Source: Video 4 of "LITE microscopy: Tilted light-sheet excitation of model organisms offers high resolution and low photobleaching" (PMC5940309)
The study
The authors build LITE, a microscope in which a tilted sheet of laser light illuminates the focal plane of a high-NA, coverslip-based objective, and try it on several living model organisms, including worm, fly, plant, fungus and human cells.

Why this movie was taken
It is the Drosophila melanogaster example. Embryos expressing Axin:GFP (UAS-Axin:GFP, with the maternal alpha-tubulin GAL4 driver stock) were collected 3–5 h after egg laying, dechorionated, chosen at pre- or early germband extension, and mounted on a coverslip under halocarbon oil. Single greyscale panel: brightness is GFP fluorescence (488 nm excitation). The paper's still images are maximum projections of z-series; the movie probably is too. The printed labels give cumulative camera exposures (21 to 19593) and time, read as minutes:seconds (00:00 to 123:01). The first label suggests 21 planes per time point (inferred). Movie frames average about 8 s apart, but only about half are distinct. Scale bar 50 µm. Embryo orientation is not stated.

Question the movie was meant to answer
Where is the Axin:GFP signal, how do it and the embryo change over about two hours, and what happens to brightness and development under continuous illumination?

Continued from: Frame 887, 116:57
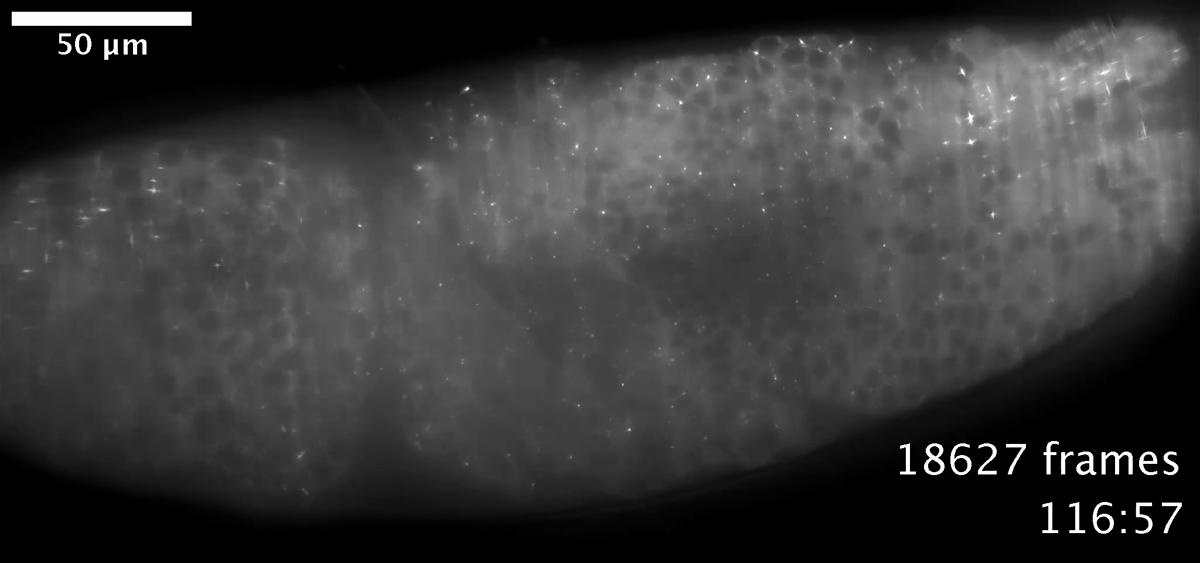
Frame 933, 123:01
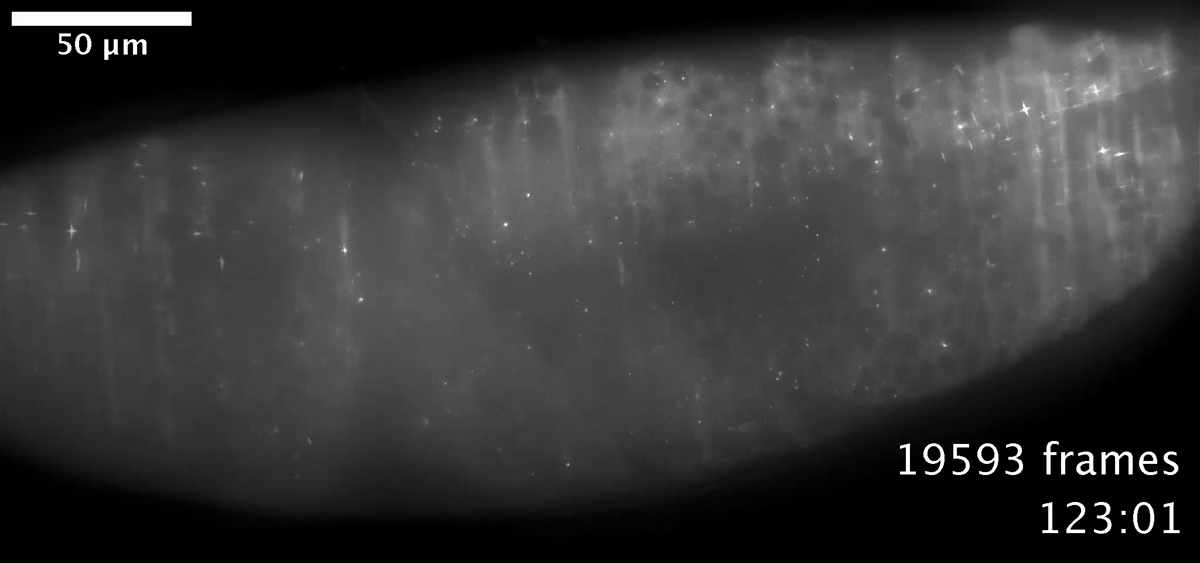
The embryo makes no clear new morphogenetic move in these last six minutes. Its outline and the germband surface stay nearly in place, while the head cells lose their dark nuclear areas from about 120 minutes, followed by much of the lower flank and tail. Bleaching should dim these cells without smearing them, so the tissue is probably turning or sinking out of the sharply imaged depth. This makes furrow opening a less likely cause of the head groove's earlier softening. Failing cells could also lose nuclear contrast, but germband surface cells still show theirs. The tail indentation remains a dark wedge under the surface lobe, with a sharper border.

Axin puncta thin out in the head and mid-embryo as those cells blur, but stay bright in the tail lobe and germband. Axin assemblies therefore persist through two hours of illumination, and tissues reshaped through most of that time. The stalled germband fits normal completion, although the movie cannot exclude late light damage.

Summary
Axin scaffolds the complex that marks β-catenin for degradation. In this embryo, Axin:GFP forms discrete puncta over diffuse cytoplasmic signal, with dark, probably nuclear, areas. The puncta persist to 123:01. Diffuse light first fades everywhere, most lastingly in the central glow, probably mostly yolk. From about 10–20 minutes cytoplasmic signal recovers, and by the end it has roughly doubled in germband and tail.

Meanwhile the tissue reshapes. The germband is already moving in the first two minutes. Its cells slide headward at up to 2 µm/min near 15–18 minutes, then at about 1.2 µm/min until roughly 47 minutes, and nearly stop by 57–60. Their front advances more slowly, closes the gap and presses against a narrowing mid-embryo fold, while a notch opens beside the head, wide by about 13 minutes. Between 40 and 60 minutes the head margin swings to and fro every five minutes or so, usually withdrawing as the notch floor lifts. Lower-flank tissue, perhaps amnioserosa, slides tailward until about 74 minutes.

At 101:22 the germband tip appears about 15 µm farther headward than at 54:38, although tissue behind it moved only about 5 µm; cells probably unrolled or came into view ahead of it. A continuous head–trunk groove is clear from about 80 to 112 minutes, then blurs, probably as tissue leaves the sharply imaged depth.

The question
The movie answers this partly. It clearly shows Axin:GFP in puncta and cytoplasm throughout (00:00 to 123:01), and substantial tissue movement under illumination (00:00, 23:29, 54:38, 101:22). The central glow halves by 23:29. Cell cytoplasm dims at first, then brightens, so supply of Axin:GFP probably outruns bleaching; with a maternal GAL4 driver its level rises through stages 9–11 in other embryos (PMC5912785). The rise differs between regions, so uniform display scaling alone would not explain it, but tissue depth may contribute and bleaching itself is not measured. Development continues, but one embryo without an unexposed control or hatching record cannot show that its pace is normal. The late blur also limits judgement of the last 15 minutes.

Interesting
Detectable Axin puncta fall by about 40% between 16 and 106 minutes while germband and tail cytoplasm roughly doubles. Assemblies may bleach, disperse or move out of the sharp depth, or haze may hide them; confidence in the fall is moderate and in its cause low. Tracking puncta beside a membrane marker, imaging at lower exposure and comparing a DIX-mutant Axin:GFP would separate these.

The head margin swings 5–7 µm about every five minutes between 40 and 60 minutes, mostly out of step with the notch floor. Surging yolk could push both, or the head epithelium could contract rhythmically. I am confident of the swings but not of their cause. Imaging labelled yolk and myosin together would show which moves first.

The head–trunk groove is still continuous at 101 minutes, although a cephalic furrow lasts about 90 minutes in other embryos (PMC12527943). It could be a later groove, slow development in a cool room, or a furrow persisting abnormally because of mounting, light or Axin overexpression. Following a membrane marker in illuminated, unilluminated and driver-only embryos would test this.

